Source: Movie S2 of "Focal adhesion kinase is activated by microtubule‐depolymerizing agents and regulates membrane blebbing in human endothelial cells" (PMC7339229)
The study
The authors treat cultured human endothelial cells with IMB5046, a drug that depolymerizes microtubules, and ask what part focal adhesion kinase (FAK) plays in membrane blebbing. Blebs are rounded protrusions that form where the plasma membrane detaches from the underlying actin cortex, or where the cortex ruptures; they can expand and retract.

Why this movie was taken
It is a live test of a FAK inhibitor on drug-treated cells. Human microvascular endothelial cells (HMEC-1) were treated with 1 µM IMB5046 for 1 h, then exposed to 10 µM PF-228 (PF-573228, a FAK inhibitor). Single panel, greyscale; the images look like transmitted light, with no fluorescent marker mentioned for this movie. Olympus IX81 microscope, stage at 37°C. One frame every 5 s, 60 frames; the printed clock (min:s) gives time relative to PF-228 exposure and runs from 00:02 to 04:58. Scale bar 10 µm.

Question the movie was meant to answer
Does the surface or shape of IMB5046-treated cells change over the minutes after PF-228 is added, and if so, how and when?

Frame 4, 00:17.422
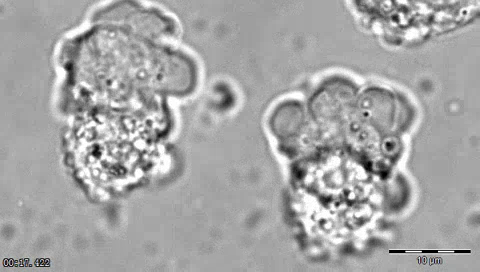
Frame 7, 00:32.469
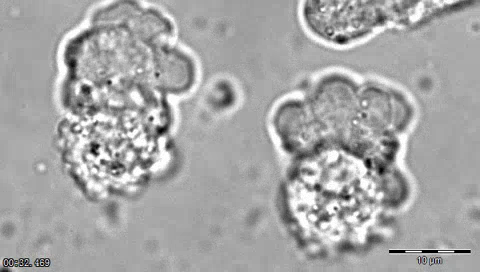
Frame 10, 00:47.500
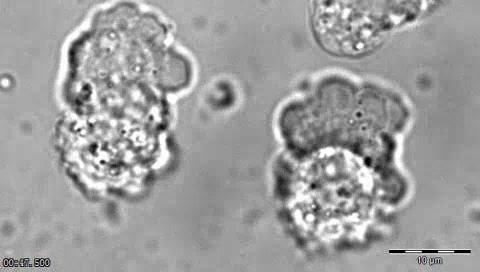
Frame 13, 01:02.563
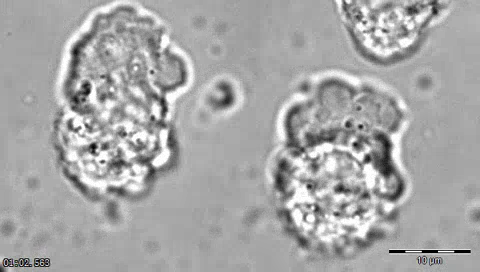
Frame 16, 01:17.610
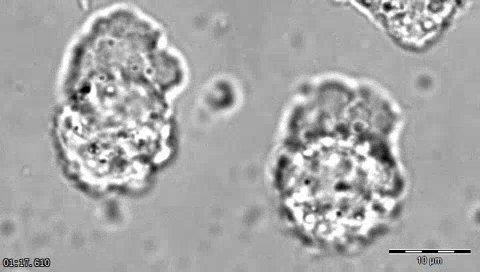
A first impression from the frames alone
The large lobes vanish more by being filled from behind than by their membrane being pulled in. Seen: in the right cell, between 00:17 and 02:07, the granular boundary advances several micrometres toward the lobed end while the outer edge there moves in only about 2 µm (estimated from the contact sheets). The left cell does the same more slowly. In both, the opposite, granular pole also withdraws toward the lobes, by roughly 4 µm in the right cell and 6 µm in the left. The cell body therefore moves into its bleb region. Inference: contraction at the granular pole, or release of a barrier at the lobe bases, may drive cytoplasm and organelles into the lobes. Classical retraction by new cortex under the bleb membrane may be the smaller part. This resembles a bleb-based advance that ends in a sphere, and it changes what PF-228 would be acting on.

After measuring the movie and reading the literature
Two-part cells collapse back into one ball
After a FAK inhibitor is added, the clear blebbing half of both measured cells shrinks while their dense half moves and widens towards it, so each two-part cell becomes one near-round body; why this happens was not tested.

Three tests that the mechanism needs are missing: a vehicle addition, a second PF-228 movie, and actin, myosin or z-data. What follows rests on two cells in one movie.

These endothelial cells, treated with a microtubule-depolymerizing drug, begin the movie in two parts: a dense granular ball and a clear half carrying large lobes. Movie S1, which appears to show the same two cells before PF-228, shows the state developing: in both, the dense body ends about 6 µm off centre. After PF-228 both lose that offset and end near-round.

The first reader said the lobes vanish mainly by being filled from behind. Measured against the dish, this holds in 1 of 2 cells. In the right cell the boundary moves 4.2 µm and the edge about 2.3 µm, a boundary share of 0.60-0.72 in all five bands. In the left cell the share is 0.48-0.62, essentially equal, which was the reader's own criterion for refutation. Rear withdrawal is real but smaller than stated, 2.8 and 4.0 µm instead of 4 and 6. A further test cuts against the claim in both cells: measured from the cell's own rear, the boundary accounts for under 0.45 of gap closure in 9 of 9 bands. Much of the apparent filling is the body translating as a whole.

Texture tracking agrees. In the right cell's first minute the lobe contents move rearward while the boundary comes forward; the rear follows later. The flow converges, and nothing suggests pumping into stationary lobes.

My preferred reading, about 50%, is that the tension difference between the two compartments fades and the cell rounds up. Against it, aspect ratio rises slightly before falling, the silhouette waist is shallow (0.90-0.95, where 1 is none), and the paper's blot shows p-MLC2 still high at 2 min, when the right cell is nearly round. Ordinary bleb retraction combined with body translation is the main rival, about 20%. Part of the boundary's advance may be optical.

The paper reports bleb retraction, and its Figure 2C displays what seems to be this right cell, without describing or measuring the body's movement. All six figures were viewed; the supplementary figure of PF-228 in HUVECs could not be opened. The nearest paper, a bleb model, already states that a retracting bleb shrinks while the cell body expands back to a sphere, and polarized blebbing cells are known to lose polarity when ROCK or myosin II is inhibited. What remains new is small: a measured convergence in two cells under FAK inhibition, and an unresolved timing question that compares different experiments.

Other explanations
1. Classical bleb retraction plus body translation, about 20%. FOR: edge retreat 2.5-4.7 µm, lobe contents move rearward first, rear-frame boundary share below 0.45 in 9 of 9 bands. AGAINST: in the stationary frame the right boundary moves about twice as far as the edge; the dense half widens (16.4 to 18.8 µm right, 15.8 to 17.8 left).
2. Active rear contraction driving contents into lobes (reader), about 10%. FOR: rear moves 2.8-4.0 µm; p-MLC2 high at 2 min. AGAINST: lobes shrink from the start; right rear moves only 0.6 of 2.9 µm before f16; no band-level sign of lobe inflation.
3. Optical effect of the body rising, about 10% as main cause, likely contributor. FOR: area falls 30-40%, bright ring forms. AGAINST: rear and outer edges do not depend on it; the interior moves in PIV.
4. Spontaneous bleb circulation, about 5%. FOR: S1 right cell repositions. AGAINST: 2 of 2 cells end near-round, and Fig. 2C shows 15 min still round.
5. Detachment or medium/osmotic effect of addition, about 5%: not excluded.

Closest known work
Nearest: PMC4632591 (Woolley 2015, passages opened). Model of a bleb made by cortex contraction: as it retracts, 'the bleb shrinks and the cell body expands' back to a sphere. Same: both boundaries move. Differs: theory, single bleb, no drug.
PMC7339229 (source, opened): the same event, called bleb retraction.
PMC4328143 (Ruprecht 2015, passages opened): polarized stable-bleb zebrafish cells lose polarization with blebbistatin or Y-27632. Same kind of reversal; differs in cell, target and readout (percent polarized at 15 min or later).
PMC9337749 and PMC8982894: passages opened, background only.
PMC4522647, PMC7817837, PMC11378911: search openings only. Cortical oscillation after microtubule loss is recalled from memory, not retrieved.
Left as new: only the measured convergence of edge, boundary and rear in two endothelial cells after FAK inhibition.

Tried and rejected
Contrast segmentation failed as a front finder; its clear-area numbers are unused. Unboxed silhouettes fused with debris or scale bar. Dense-body area in a check is noisy (S2 left f25 outlier); only the offset trend is used. A waist test came out weak: S2 0.90-0.95 rising to 1.0, S1 left 0.85-0.98 and S1 right mostly 0.96-0.99, so the 'constriction opens' wording of my first version is dropped. The mask closing may understate narrow necks. Front tracing used hand-placed hints, so its column spread understates error, especially at the diffuse left-cell start. Drift moves all boundaries alike and cannot create opposed motion. The partly visible third cell was not measured. Ten searches found no paper describing this motion.

